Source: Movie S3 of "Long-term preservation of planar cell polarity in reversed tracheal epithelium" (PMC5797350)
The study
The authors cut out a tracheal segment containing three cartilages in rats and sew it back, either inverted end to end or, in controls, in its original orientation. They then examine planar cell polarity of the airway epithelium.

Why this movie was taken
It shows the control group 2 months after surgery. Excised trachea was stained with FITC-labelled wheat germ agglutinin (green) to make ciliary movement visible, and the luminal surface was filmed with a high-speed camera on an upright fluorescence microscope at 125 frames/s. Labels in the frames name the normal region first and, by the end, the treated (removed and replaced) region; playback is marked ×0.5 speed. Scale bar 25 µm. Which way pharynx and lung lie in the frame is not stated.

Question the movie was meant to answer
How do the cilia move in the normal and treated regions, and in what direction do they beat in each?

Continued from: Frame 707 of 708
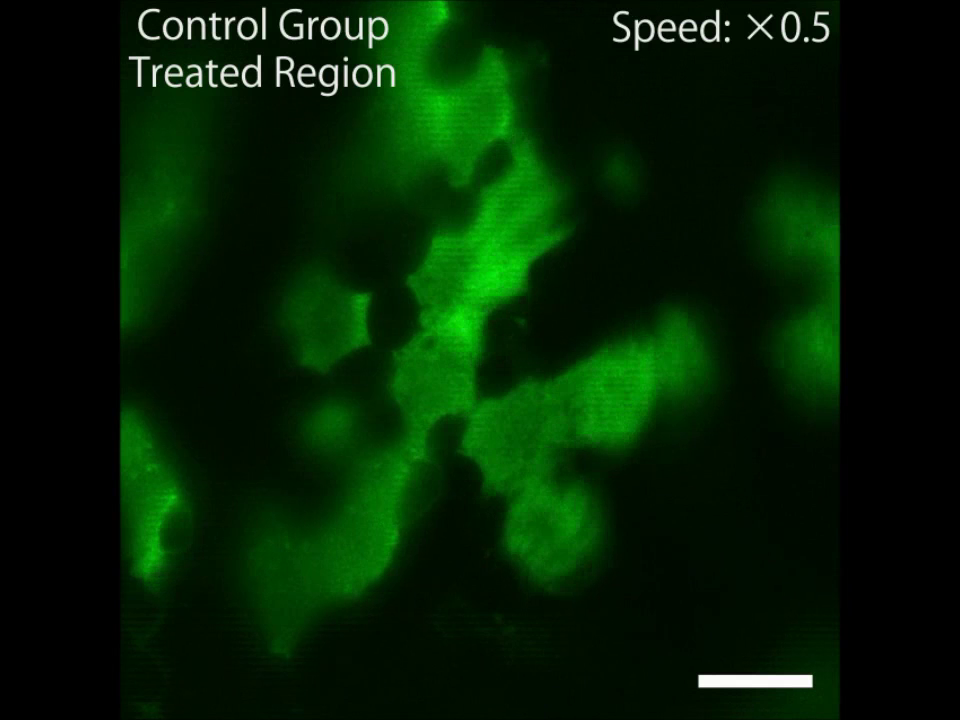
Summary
In rat trachea, multiciliated cells move mucus by dynein-driven beating, and planar cell polarity aligns their basal bodies so that neighbouring cells beat together. The movie has no clock, so times are frame numbers, and rates assume 30 frames per second playback. In the normal region (frames 1-247, ×0.5), cilia beat at about 11 Hz in a stationary epithelium, and a wave of brightening crossed most tufts toward one side. A few nearly still frames (about 249-253) are probably a held picture. From about frame 255, the view travelled across the surface at ×10. Patches became sparse around frames 325-335 and nearly vanished around 351-363. A broad glow at 365 gave way to a mesh of wavy strands (367-371), then a large labelled mass and a ragged ring (381-383). Sharp groups of labelled cells appeared at 407 and 437-441. The replaced segment came into view at about 447 and drifted some 30 µm before settling; its cilia beat at about 11-13 Hz, clearly so from about 521 to 707.

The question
Cilia beat in both regions, at similar rates, in tufts and margins of a stationary epithelium. In both, the wave of brightening crosses the field in much the same direction, the means differing by roughly 20-50 degrees. In the replaced segment's branch, the ciliary margin creeps out 4-5 µm for a little over half of each beat and withdraws faster; the normal tuft shows the same sense more weakly. The effective stroke therefore probably points against the wave in both regions, so the replaced segment probably beats in line with its normal neighbour. The study's other recordings agree. Beads in the control group move one way in both regions, opposite to these waves if the views share an orientation. In the inversion group, both bead transport and ciliary wave are reversed in the treated region relative to the normal one. A wave running against transport is called antiplectic (PMC5845650). Limits: one control recording, no individually traced cilium, an unrotated view assumed, and pharynx and lung ends not stated.

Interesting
1. The wave of brightening runs opposite to bead transport in control and inversion recordings alike, and turns round together with it in the inverted segment. Airway metachrony may therefore be set by stroke polarity, cell by cell, and be antiplectic here. Moderate confidence, since beads and cilia were filmed separately. Test: film beads and labelled cilia in the same field, at the full 125 frames/s, and map basal feet and Vangl1 afterwards.

2. The near-blank stretch, followed by wavy strands, a bright mass and a ragged ring (351-383), could mark the healed join, with few cilia and exposed matrix. A fold or mucus could look similar. Low to moderate confidence. Test: mark the sutures, take z-stacks along the trachea, and stain the same site for collagen, basal cells and cilia.

3. In the replaced segment, scalloped labelled cells surround rounded unlabelled gaps, many about 10 µm wide (477-707), and a star-shaped labelled cell barely flickers while its neighbours beat. The gaps may be bulging secretory cells, and the star-shaped cell one that lacks beating cilia or lies out of focus. Moderate confidence in the shapes, low in identity or any difference from normal. Test: stain acetylated tubulin, CCSP and MUC5AC, and count both regions.

